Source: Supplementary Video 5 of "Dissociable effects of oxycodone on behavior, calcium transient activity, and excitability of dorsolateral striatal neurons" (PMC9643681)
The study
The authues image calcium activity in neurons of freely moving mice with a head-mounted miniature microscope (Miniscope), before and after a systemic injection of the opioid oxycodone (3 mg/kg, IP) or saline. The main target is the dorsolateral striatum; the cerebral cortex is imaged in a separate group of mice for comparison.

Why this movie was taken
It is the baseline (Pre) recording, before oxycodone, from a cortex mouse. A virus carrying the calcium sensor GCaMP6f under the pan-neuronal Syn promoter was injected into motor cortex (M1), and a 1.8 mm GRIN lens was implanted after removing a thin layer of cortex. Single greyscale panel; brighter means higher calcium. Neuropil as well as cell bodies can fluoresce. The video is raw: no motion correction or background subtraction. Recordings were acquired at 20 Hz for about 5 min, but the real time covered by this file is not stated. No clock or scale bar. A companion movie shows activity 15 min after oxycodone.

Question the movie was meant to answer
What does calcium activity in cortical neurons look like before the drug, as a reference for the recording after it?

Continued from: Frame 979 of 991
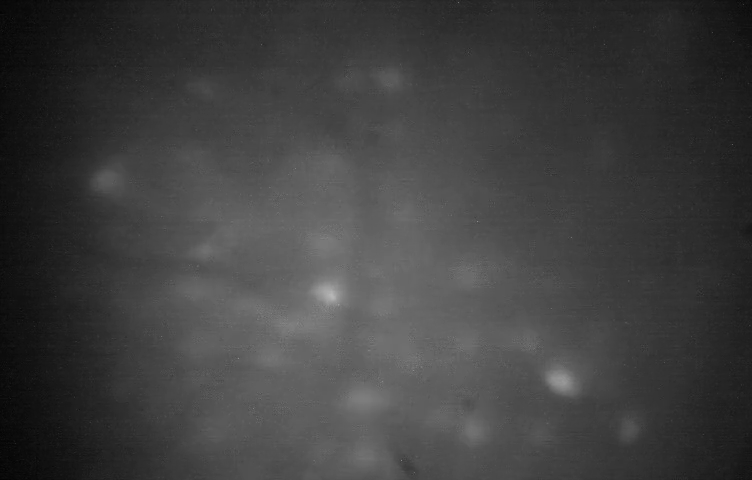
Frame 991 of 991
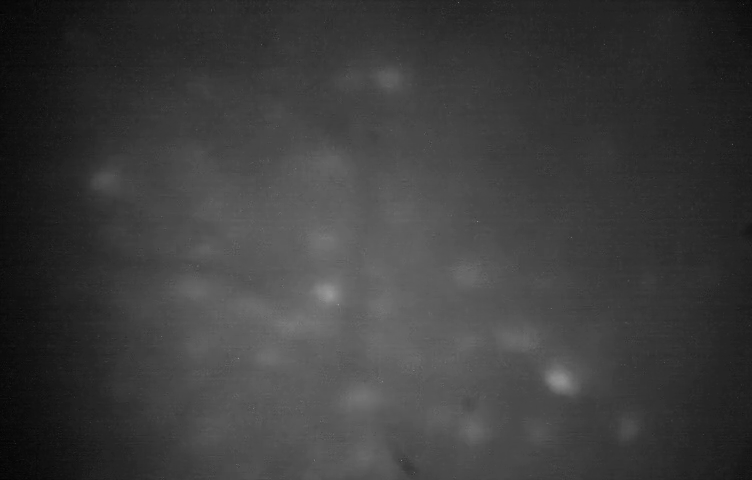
The recent near-joint burst in motor cortex winds down, and calcium clearance now dominates in the cells that took part. The central neuron dims steadily without a new flare, the far-left soma fades with it, and the small soma above the left-hand cell, already falling, sinks almost into background. Their declines suggest that spiking has stopped or slowed enough for pumps to outpace entry. The soma above the upper-left one and the lower-edge cell fade too, and the diffuse glow subsides slightly.

Meanwhile, the soma just above left of the isolated right-hand neuron gains signal and broadens, perhaps as a close neighbour joins it. The isolated cell dims only a little and the upper-edge neuron begins to recover, so this is not uniform dimming.

The baseline thus ends as it ran: selective, staggered firing with occasional loosely shared bursts. Comparison after oxycodone should consider burst frequency and co-activity in the same cells, not just the number of bright spots.

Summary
The neurons under the lens in motor cortex fire in brief, selective bursts. Each burst admits calcium, which brightens GCaMP6f quickly and is then cleared more slowly. The real duration is not stated, so times are frame numbers; at the 20 Hz recording rate the file would last about 50 s, which fits the transients better than the full 5 min.

About eight somata stood out at frame 1. From then to frame 523 different cells took turns: the left-hand neuron burst repeatedly (high peaks near 249 and 283), the central neuron flared briefly many times, and cells near the lower and upper edges held raised calcium longer from about 381 to 505. Between 523 and 547 the central, upper-left and several other somata rose almost together while the diffuse glow swelled. Partial regroupings occurred before and after (near 158, 571–595, 905–955, 957–979), with changing members and order. The isolated right-hand neuron rose and fell slowly several times: highest near 435, nearly lost by 671–715, raised again near 787, lower at 884 and bright to the end. By 905 the left-hand neuron had sunk almost to background, and clearance dominated in the last burst's cells at 991.

Positions held throughout, so calcium explains most changes. Sudden steps in many cells at 29–31 and 955–957 probably reflect gaps in the recording. Staggered firing probably reflects differing inputs, with drive occasionally shared.

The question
Before the drug, this cortical field shows sparse, staggered somatic calcium transients over a diffuse glow, with cells differing in burst length and recurrence, and occasional loosely shared bursts. Frames 1, 257, 671, 905 and 991 show the changing active set; 523–547 and 957–979 show the clearest joint events.

The movie answers the question partly. It clearly describes baseline activity, but it comes from one mouse, without behaviour, cell types or a confirmed timescale. Event rates per unit time remain unmeasured, silent cells may be missed, and neuropil contaminates dim somata. It cannot show any effect of oxycodone; that needs the same cells afterwards and saline controls.

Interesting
1. A loose, recurring group. The central, far-left and small soma above the left-hand cell rose near 158, in 523–547, 905–955 and 957–979, in varying order. Rises of the central cell and small soma coincide more than in time-shifted traces (correlation 0.39, no shift among 445 as high); the far-left cell's link is weaker (0.19–0.26), and the left-hand cell shows none with the central one. They may share input, perhaps around movement. Confidence is moderate for the first pair, low for the rest, given few events and raw traces. Test: repeat in longer recordings after neuropil correction, aligned to tracked behaviour.

2. Different calcium kinetics. Most bursts of the central and left-hand neurons halve within about 16–28 frames, and the left-hand cell stays high mainly by refiring. The isolated right-hand neuron takes 72–90 frames to halve after each rise, and the upper-edge and lower-left cells are also slow. This could reflect tapering firing, cell type, or calcium buffering by heavy sensor expression. That the kinetics differ is fairly certain; the cause is not. Test: spike recordings from matched cells, or an interneuron label.

3. The elongated structure's ends separated. They lit together early (frames 1, 207) but apart later: the lower end dominated at 257, the upper lit alone at 671 and 727. Two neighbouring cells are likely, with moderate to high confidence. A separate soma just to the right of the lower end, active near 687 and 791, is easily mistaken for it. Test: two-photon imaging, or source separation of the traces.

